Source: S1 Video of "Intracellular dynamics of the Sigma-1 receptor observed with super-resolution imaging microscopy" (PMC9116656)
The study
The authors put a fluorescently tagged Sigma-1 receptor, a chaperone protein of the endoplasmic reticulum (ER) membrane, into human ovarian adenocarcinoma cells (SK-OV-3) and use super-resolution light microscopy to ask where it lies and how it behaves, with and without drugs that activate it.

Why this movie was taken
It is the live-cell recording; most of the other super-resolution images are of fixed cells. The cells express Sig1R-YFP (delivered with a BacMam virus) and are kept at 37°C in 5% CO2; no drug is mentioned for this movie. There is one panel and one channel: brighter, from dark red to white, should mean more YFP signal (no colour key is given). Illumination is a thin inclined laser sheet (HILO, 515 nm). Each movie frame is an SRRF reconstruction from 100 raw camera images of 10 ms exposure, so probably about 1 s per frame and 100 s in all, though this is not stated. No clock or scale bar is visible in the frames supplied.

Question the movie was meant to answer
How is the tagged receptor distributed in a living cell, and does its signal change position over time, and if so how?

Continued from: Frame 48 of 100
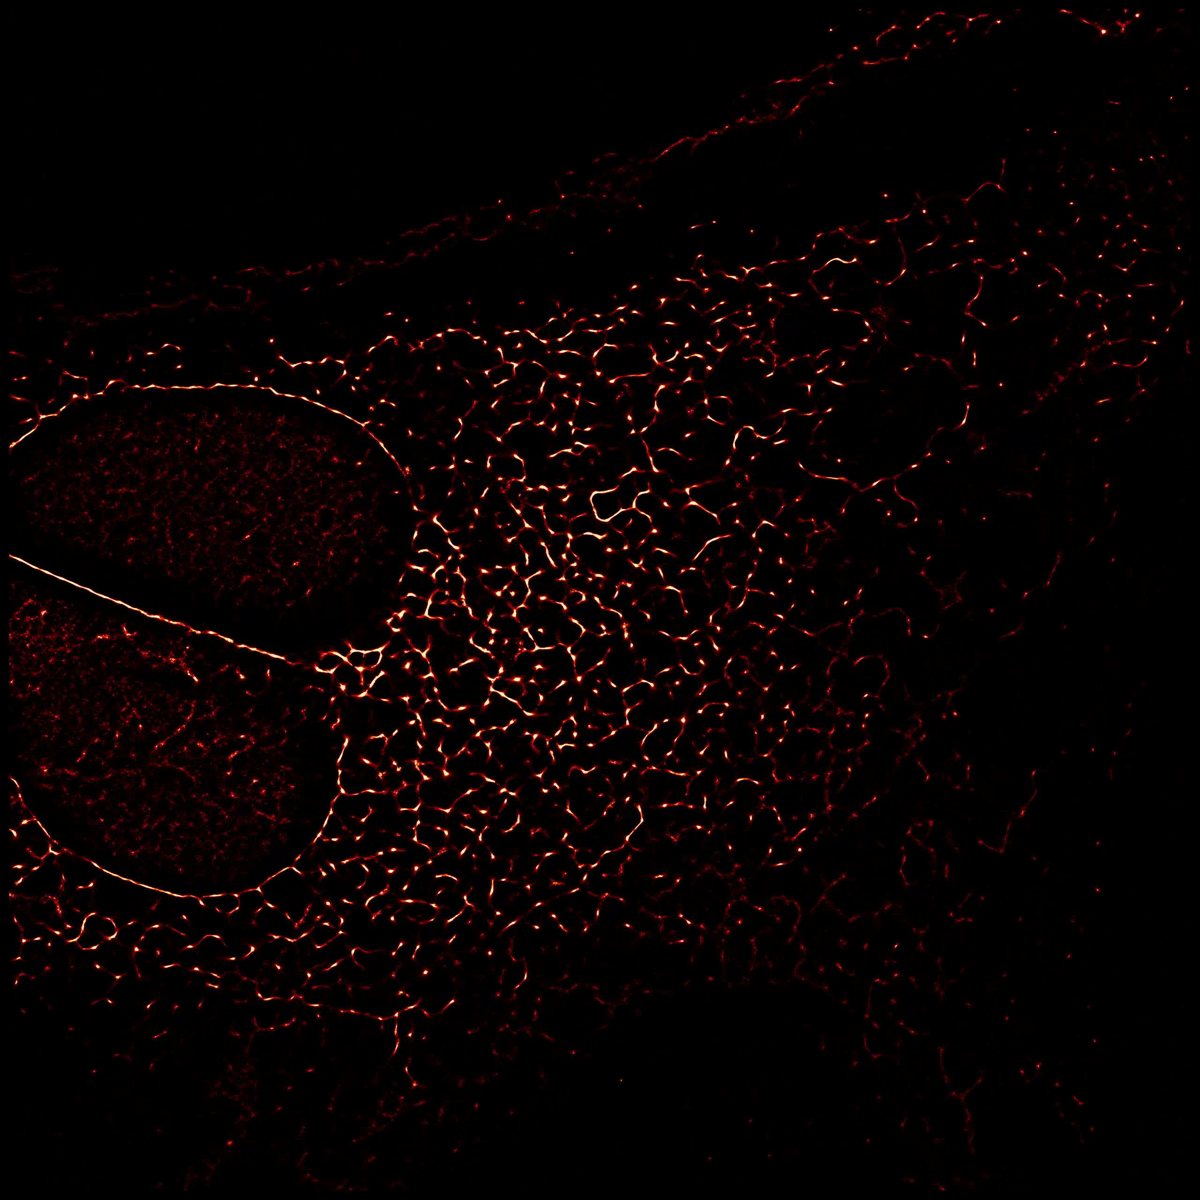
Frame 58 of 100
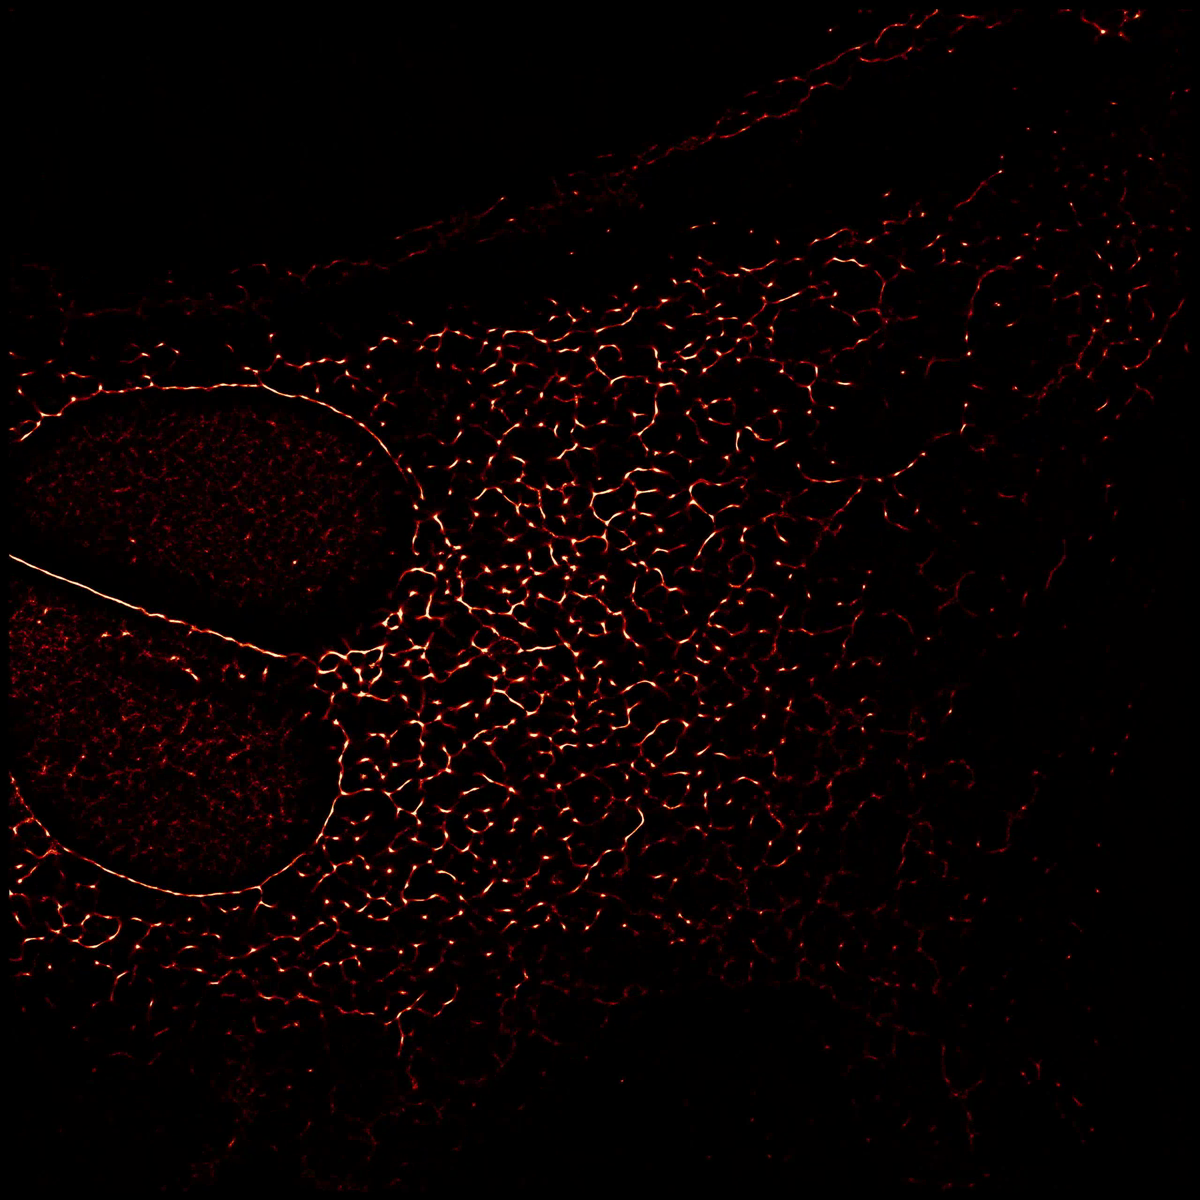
The ER is remaking some junctions while letting others go, so connectivity turns over in a mesh of roughly constant density. The arch near the outer side of the dense zone loses the lowest part of its lower limb between about frames 50 and 53, though the rest of the limb and the crest remain to frame 58. Its base was therefore not firmly held, as I suggested earlier, though the missing part may instead have slipped out of the thin illuminated sheet. Just below, the two limbs that parted around frame 44 come together again by about frames 52–53 and stay in contact or very close to frame 58, while the strand above them bows into a large loop that is almost closed by frames 57–58. Renewed fusion, or a junction sliding back, would explain this. The small polygon beside it survives with a redrawn outline, showing that some loops outlast their neighbours.

At the upper margin, a hooked tubule now curves down on its peripheral side, while the lower border of the large ER-poor space nearby keeps its course, perhaps supported by an unlabelled organelle. The envelope itself is not quite still: since the start, the part of the shared border nearest the mesh has crept toward the upper nucleus by about 2–3% of that nucleus's width, and the lower nucleus's rim has moved the same way. Perinuclear Sig1R-YFP enrichment remains unchanged, again favouring local carriage with the membrane over net redistribution.

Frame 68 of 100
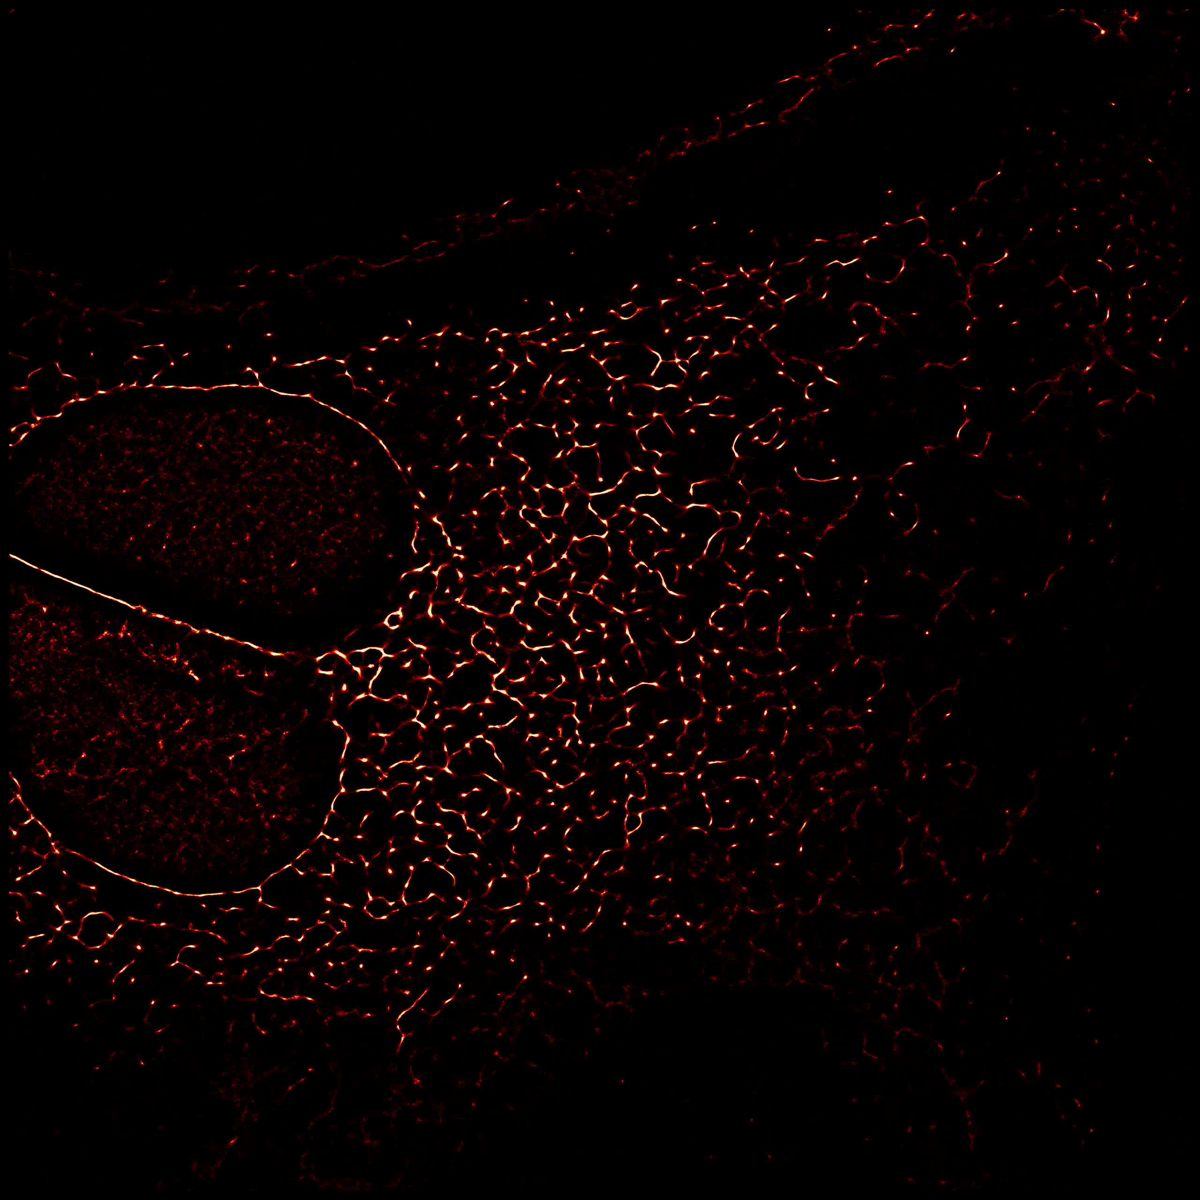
The ER is now undoing connections around the large ER-poor space at the outer edge of the dense mesh, while tubules closer in change partners. By about frame 68 the space's lower border has parted in the middle: its inner part remains as a short hook, its outer part turns down into a neighbouring loop, and the long tubule along the peripheral side is reduced to fragments. I suggested this border was held by an organelle, but any such support was only partial. Retraction or sliding out of the thin illuminated sheet would fit, though SRRF may break up faint tubules.

Nuclear-side, the loop above the re-formed junction opens by about frame 60. The junction's limbs stay close, and its side branch then curls over, so that by frames 67–68 they run together as one hooked tubule. The small polygon beside it opens while its upper side persists as a strand. Just above, the arch's lower limb bends into a curve and by about frames 63–66 links again to the strand below, so this old element regains a connection rather than arising anew. Junction sliding or branch release probably explains these exchanges.

The nuclear rims and perinuclear Sig1R-YFP enrichment persist, so local membrane turnover still does not redistribute the receptor across the cell.

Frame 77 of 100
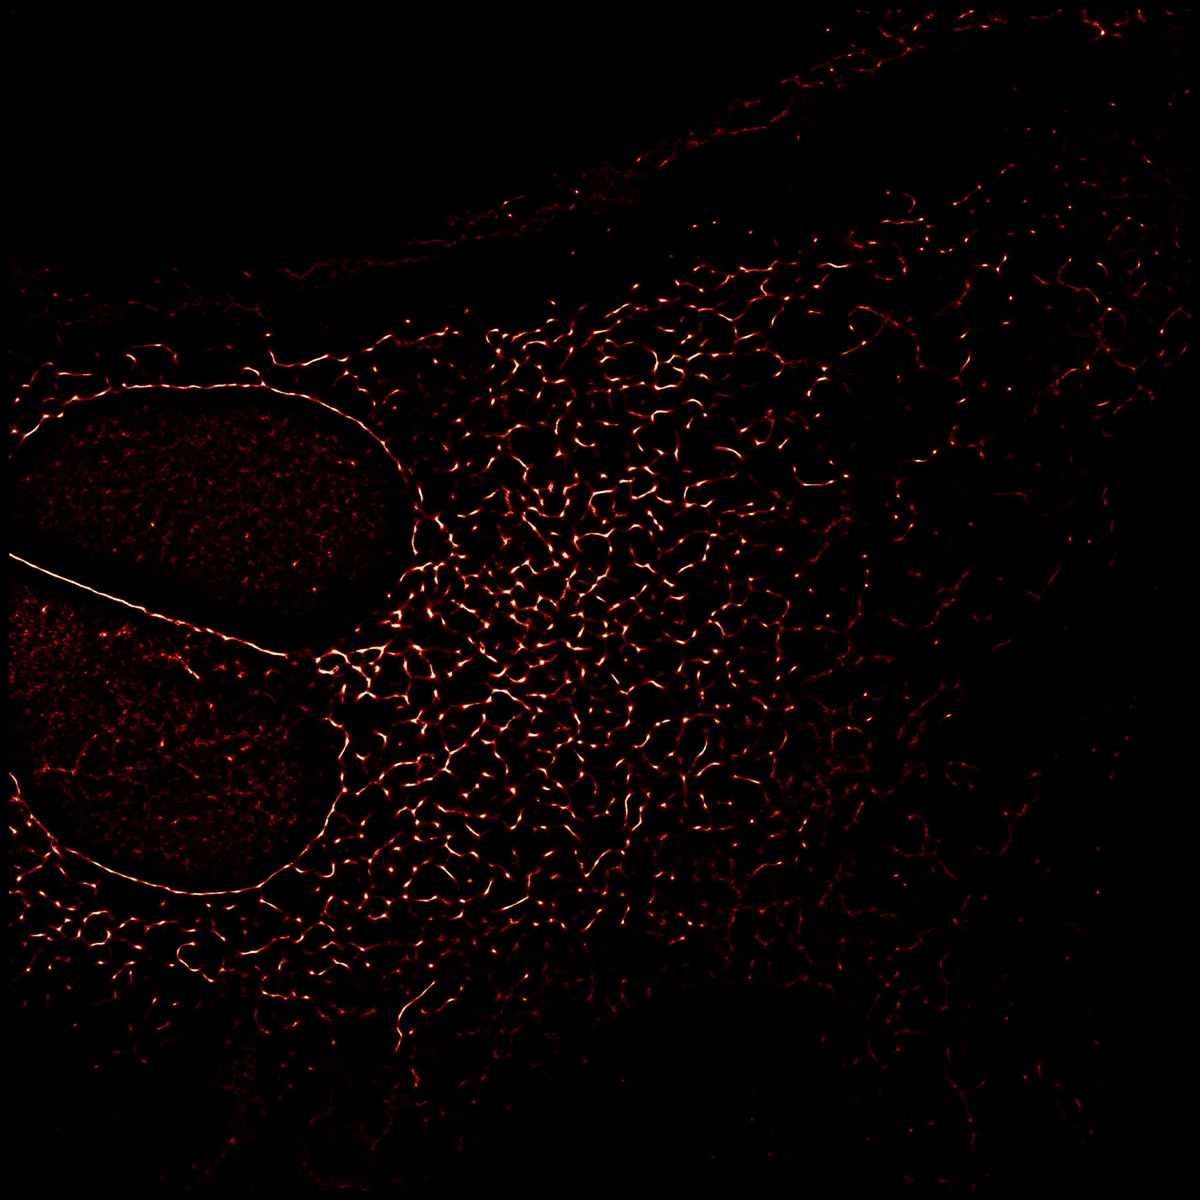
The ER is straightening and re-joining the curved tubules at the outer side of the dense mesh. The arch's limb kinks at about frames 69–71, lets go of the strand that led outward from it by about frames 74–75, and ends as a short oblique strand, so the tubule survives but lies along a new line. The hooked tubule below it lasts only two or three frames: by frame 69 its upper and lower limbs meet a side strand at a three-way junction, and by about frames 72–73 the lower limb has come away again. Branch release and junction sliding under tension would produce both changes, and slipping from the thin illuminated sheet could mimic the losses.

Nearby, the short hook left from the lower border of the ER-poor space survives, so some parts of the mesh are steadier, perhaps because they are tethered. Farther out, a new strand spans part of the ER-poor space by about frame 72, joining the mesh to the peripheral tubule, and is still there at frame 77. The ER thus gains a connection here, perhaps by tubule growth and fusion, while losing others closer in.

Sig1R-YFP stays on the nuclear rims and enriched around them, with local rearrangement but no net outward shift.

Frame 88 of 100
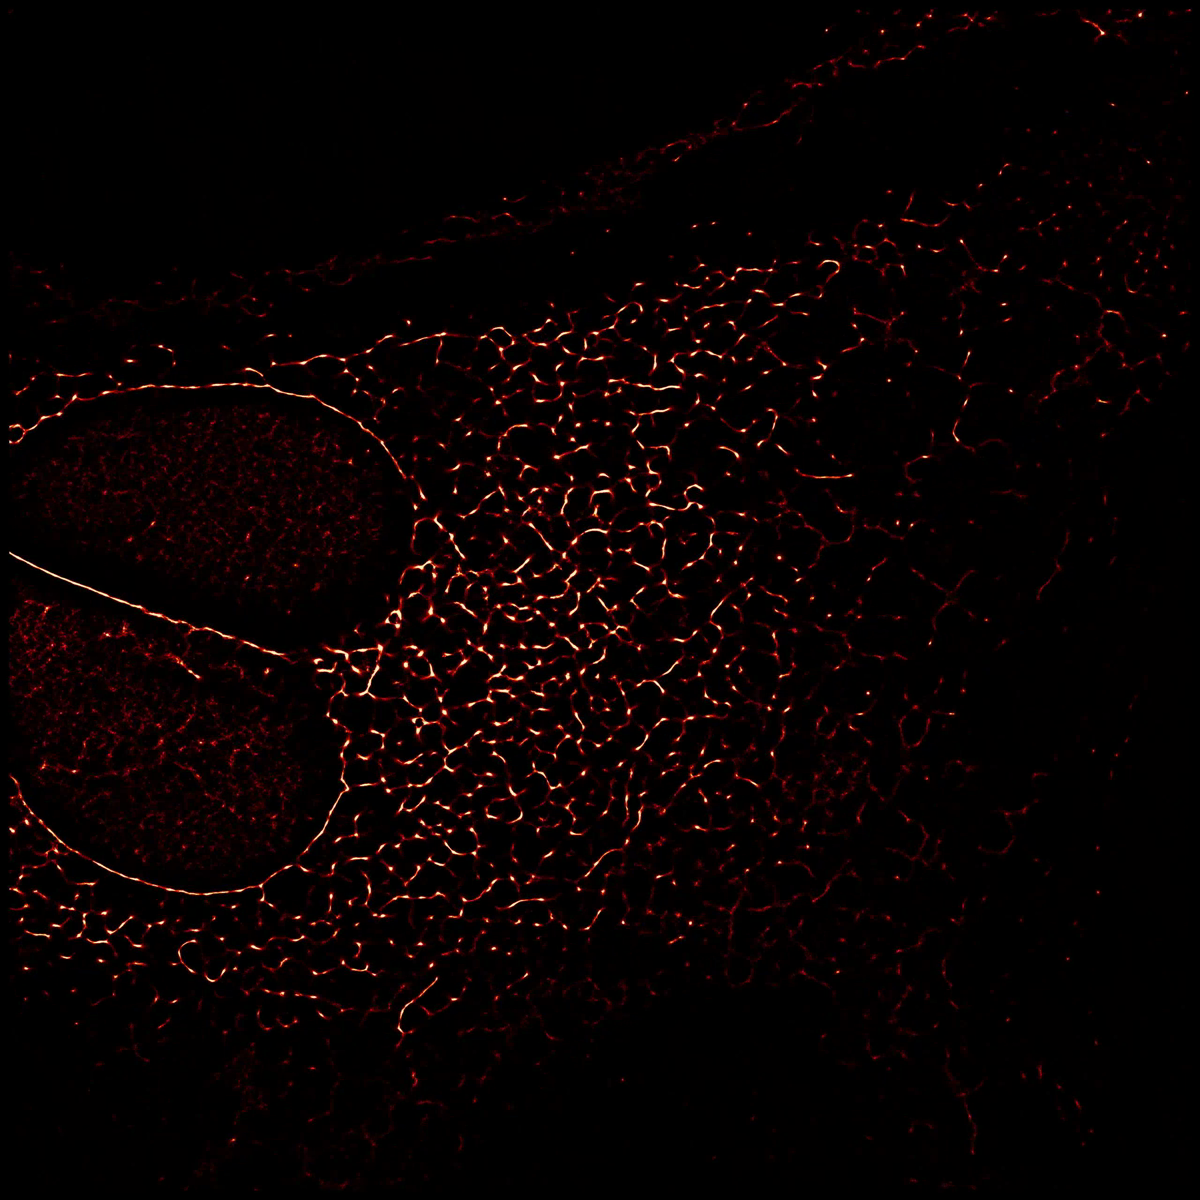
The ER continues to reshape locally, and this interval shows a curved tubule giving way to a lasting straighter one. The short hook left at the lower border of the ER-poor space flattens by about frames 81–83 and stays nearly straight to frame 88. Slack taken up under tension between attached ends would explain this, as would a new junction changing its pull. The hook's survival from frame 68 supports some form of tethering, although its shape was not fixed.

Around the same space, the ER strand on the peripheral side becomes more continuous by frame 88, with a curved lower end. The strand that bridged the space since about frame 72 holds to about frame 86 and is broken into short pieces by frame 88, so the new connection lasted roughly 15 s, if frames are about 1 s apart; retraction or loss from the thin illuminated sheet would both fit. At the upper margin, the arc present since the first frame, by now a shallow wave, bends into a tight hook by about frames 83–86, so straightening is not general.

The nuclear rims and perinuclear Sig1R-YFP enrichment show no abrupt change, again without visible net export.

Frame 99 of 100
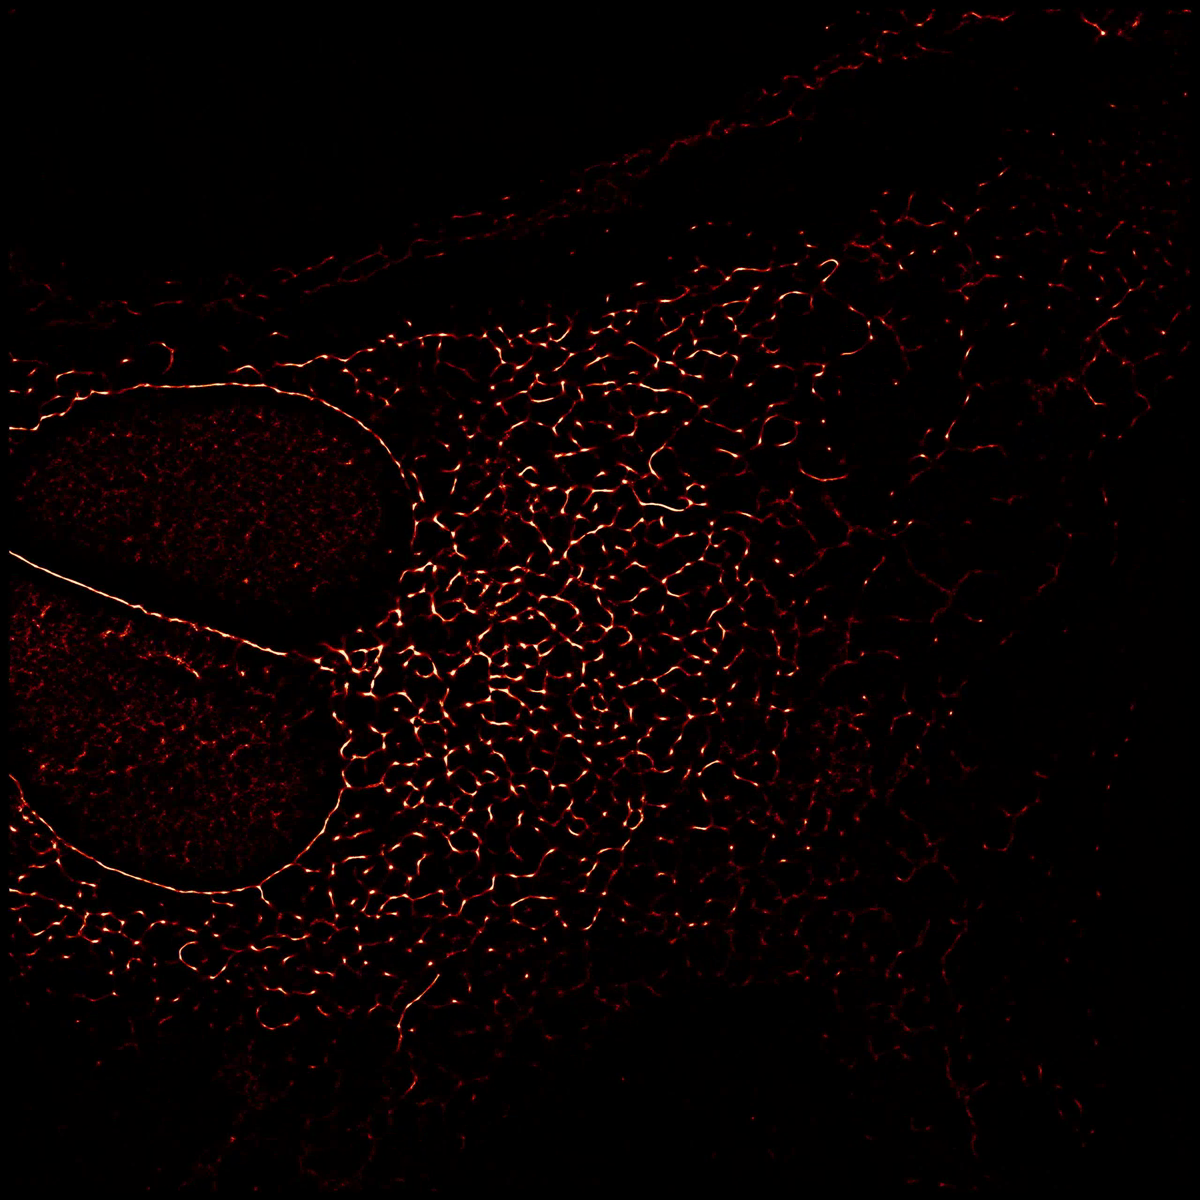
The ER ends the recording as it began, trading tubule connections within a mesh of steady overall extent. In the dense zone, a bright, nearly straight tubule keeps its course through frame 99 and is joined at its inner end to a neighbouring strand by about frame 90. A C-shaped branch at its outer end lasts to about frame 97 and is then redrawn. Below it, a short free strand swings round and joins a neighbour by about frames 96–97, and above it a curved tubule is distinct by about frame 97. Junction sliding or fusion could explain these exchanges, although strands entering the thin illuminated sheet could look similar.

Around the ER-poor space, the flattened tubule persists, consistent with tethering, whereas the peripheral strand's lower end, which led only outward, now also joins a strand toward the nuclei. The tight arch at the upper margin also survives, apart from a momentary straightening near frame 97.

The nuclear rims keep their form, but over the recording the part of the shared border nearest the mesh has crept toward the upper nucleus by about 3–4% of that nucleus's width, and the lower nucleus's outline has moved the same way, while the upper nucleus's outer rim has barely moved. Perinuclear Sig1R-YFP enrichment remains throughout. In this resting cell, the receptor's visible position therefore changes mainly with local ER remodelling, without net export. Receptors could still diffuse extensively within the membrane, because exchange would leave this steady pattern unchanged.

